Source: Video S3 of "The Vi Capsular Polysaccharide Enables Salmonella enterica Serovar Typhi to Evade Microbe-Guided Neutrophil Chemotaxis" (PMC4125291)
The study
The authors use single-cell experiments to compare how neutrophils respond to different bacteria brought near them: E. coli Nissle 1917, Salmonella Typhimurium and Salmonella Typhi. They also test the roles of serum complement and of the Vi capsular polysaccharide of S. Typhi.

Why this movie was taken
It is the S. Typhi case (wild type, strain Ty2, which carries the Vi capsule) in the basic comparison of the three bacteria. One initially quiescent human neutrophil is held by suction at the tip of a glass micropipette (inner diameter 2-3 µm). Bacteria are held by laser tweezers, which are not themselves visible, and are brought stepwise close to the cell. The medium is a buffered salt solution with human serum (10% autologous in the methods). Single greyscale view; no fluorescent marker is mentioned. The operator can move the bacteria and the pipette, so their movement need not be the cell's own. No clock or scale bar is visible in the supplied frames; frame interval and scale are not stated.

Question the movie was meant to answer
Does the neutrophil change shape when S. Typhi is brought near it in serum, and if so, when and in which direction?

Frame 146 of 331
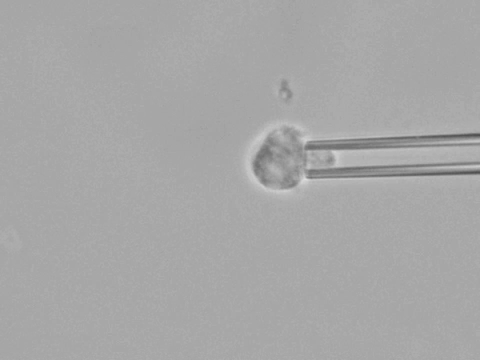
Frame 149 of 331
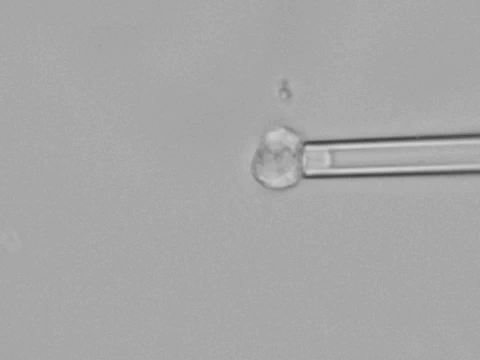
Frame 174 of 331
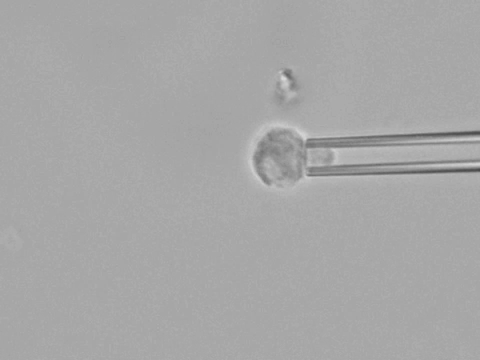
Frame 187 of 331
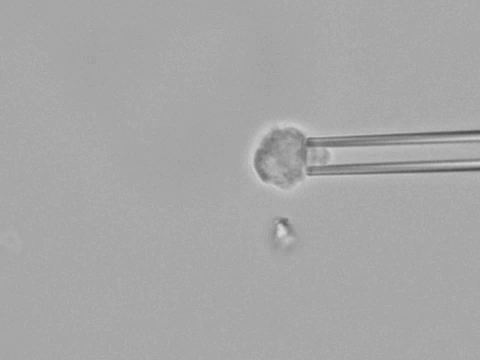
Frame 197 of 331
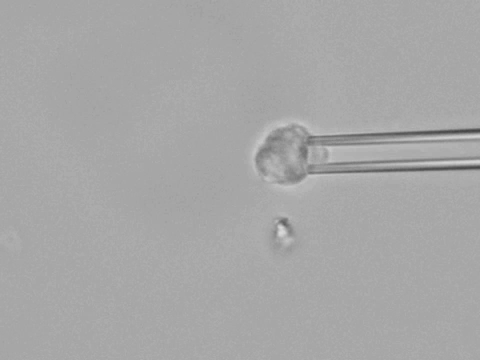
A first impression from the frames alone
A pale margin or lobe may follow the bacteria around the cell, visible mainly in one focal plane. Seen: in frames where the focus brings out the pale cell margins, a pale lobe or crescent lies on the flank facing the bacteria at 149. It lies on the opposite flank, with the bacteria there, at 227. At 255 it spans the free pole and the flank the bacteria have just left, with the bacteria now at the free pole. At 302-312 it forms a notched lobe toward the free pole. My notes dismissed each one singly as a focus effect, but focus alone does not obviously explain why the side changes with the bacteria. Inference: a weak, granule-poor actin front that reorients but never advances, perhaps lying above or below the usual focal plane. The sample is small, and the far margin also brightens at 149.

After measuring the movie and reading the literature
Pale cell edge mostly stays put
Pale edges that seemed to follow capsule-coated typhoid bacteria around one white blood cell are seen mainly just after refocusing and mostly on one side of the cell (9 of 12 refocusing events), and they faced the bacteria in only 4 of 12, though a very weak response cannot be excluded.

The first reader saw a pale lobe that seemed to move round one human neutrophil as capsulated S. Typhi was moved, and inferred a weak actin front that reorients without advancing. That inference needs z-stacks and an actin probe; neither exists here, and bacteria were moved only three times.

The pale zones are real features of the images. They appear best in frames just after abrupt focus jumps; frame 149 is a single such frame.

The following is not established. I grouped frames of extreme focus into 12 events and measured brightness just inside the cell edge. The brightest side faced the bacteria in 4 of 12, which is chance for three sides: 0 of 3 before any move, 1 of 1 at the top, 2 of 2 at the bottom, and 1 of 6 after the return to the pole. The bottom was brightest in 9 of 12, and in 7 of 10 when the bacteria were elsewhere. Frame 102, at the same focus as 149, has top and bottom crescents before the bacteria had been moved.

Some measurements go the other way. In the outermost fixed ring, 14 of 15 frames of highest focus were brightest on the facing side. That ring crosses the membrane and halo; registering to the edge lowers it to 7 of 15. A nominal association at zero lag remains (p 0.00-0.05 for F>=28), among many uncorrected tests on one cell. The dark zone opposite the pale flank shifted about 40 degrees away from the bacteria in the bottom period, but not in the top period.

The outline is the stronger test. It follows the bacteria in S6, capsule-less mutant (rho 0.74), and S2, S. Typhimurium (0.57), but not here (0.00, p 0.75), in heat-inactivated serum (S4, S5), or with wild-type S. Typhi and a mouse cell (S7, 0.09). The pale-margin test itself was not run in those movies.

The cell does ruffle: a protrusion grows at the bottom while bacteria are at the top (116-134), and a notched lobe appears at 301-312.

The paper reports no chemotactic response to S. Typhi, and Fig 1C shows none. Weak signalling is still plausible: Fig 2D plots some migration to wild-type S. Typhi, and Fig S4B shows small pale tufts facing S. Typhimurium with C5a blocked, the nearest precedent.

I conclude, at about 75%, that this is a mainly fixed pale flank plus undirected ruffling, made to look mobile by selected focus frames. A weak rim response is about 10%.

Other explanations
1. Weak actin front that reorients without advancing: about 12%. For: nominal lag-0 p 0.00-0.05 edge-registered in F>=28 frames; outer-ring 14/15; Fig 2D plots some complement-dependent migration to wild-type S. Typhi above vehicle, and 2F about 11% C3-positive bacteria; Fig S4B shows small pale tufts facing S. Typhimurium under anti-C5a. Against: 4/12 events facing, 1/6 after return, outline rho 0.00, no probe; brightness does not track real pseudopods well in S6.
2. Undirected ruffling as the only cause, without a fixed flank: about 8% (as a contributor, likely). For: 116-134 protrusion away from bacteria; lobe at 301-312. Against: bottom preferred 9/12.
3. Slow rotation of an internal pale/dark region: about 4%. For: darkest angle shifts about 40 degrees in the bottom period. Against: no shift from pole to top (40 to 42).
4. Pure optical effect with no structure: about 1%. Against: two unequal crescents, and bottom pale at middle focus in many frames.

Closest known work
PMC4125291 (opened in passages): nearest. Same cell reported as non-responding; its Fig S4B already shows small bacteria-facing tufts without long pseudopods when C5a is blocked, for S. Typhimurium. Differs: visible tufts, other bacterium, antibody. PMC5445147 (opened in passages): same assay; pseudopods retract and re-form after relocation, threshold concentration required; real protrusion, not a pale rim. PMC4466529 (opened in passages): Coccidioides; target-correlated shape change is the detection criterion. PMC5614560 (abstract only): lamellar 3D protrusions. Left as new only if rival 1 holds: a pale rim following wild-type capsulated S. Typhi without outline change; this is not established.

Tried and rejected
Fixed rings depend on the cell centre, and the 20-27 px ring includes membrane and halo; replaced by an edge-registered band. My earlier statement that all 15 F>=31 frames are brightest at the bottom holds for the 90th percentile at 14-25 px, not for every measure, and those frames are only about six events. First multi-movie run gave no output. Zero-lag outline test missed the responder S2; lagged test recovers it. Single rho values mislead: negative controls drift to about 0.4 at long lags, so shift nulls were added.

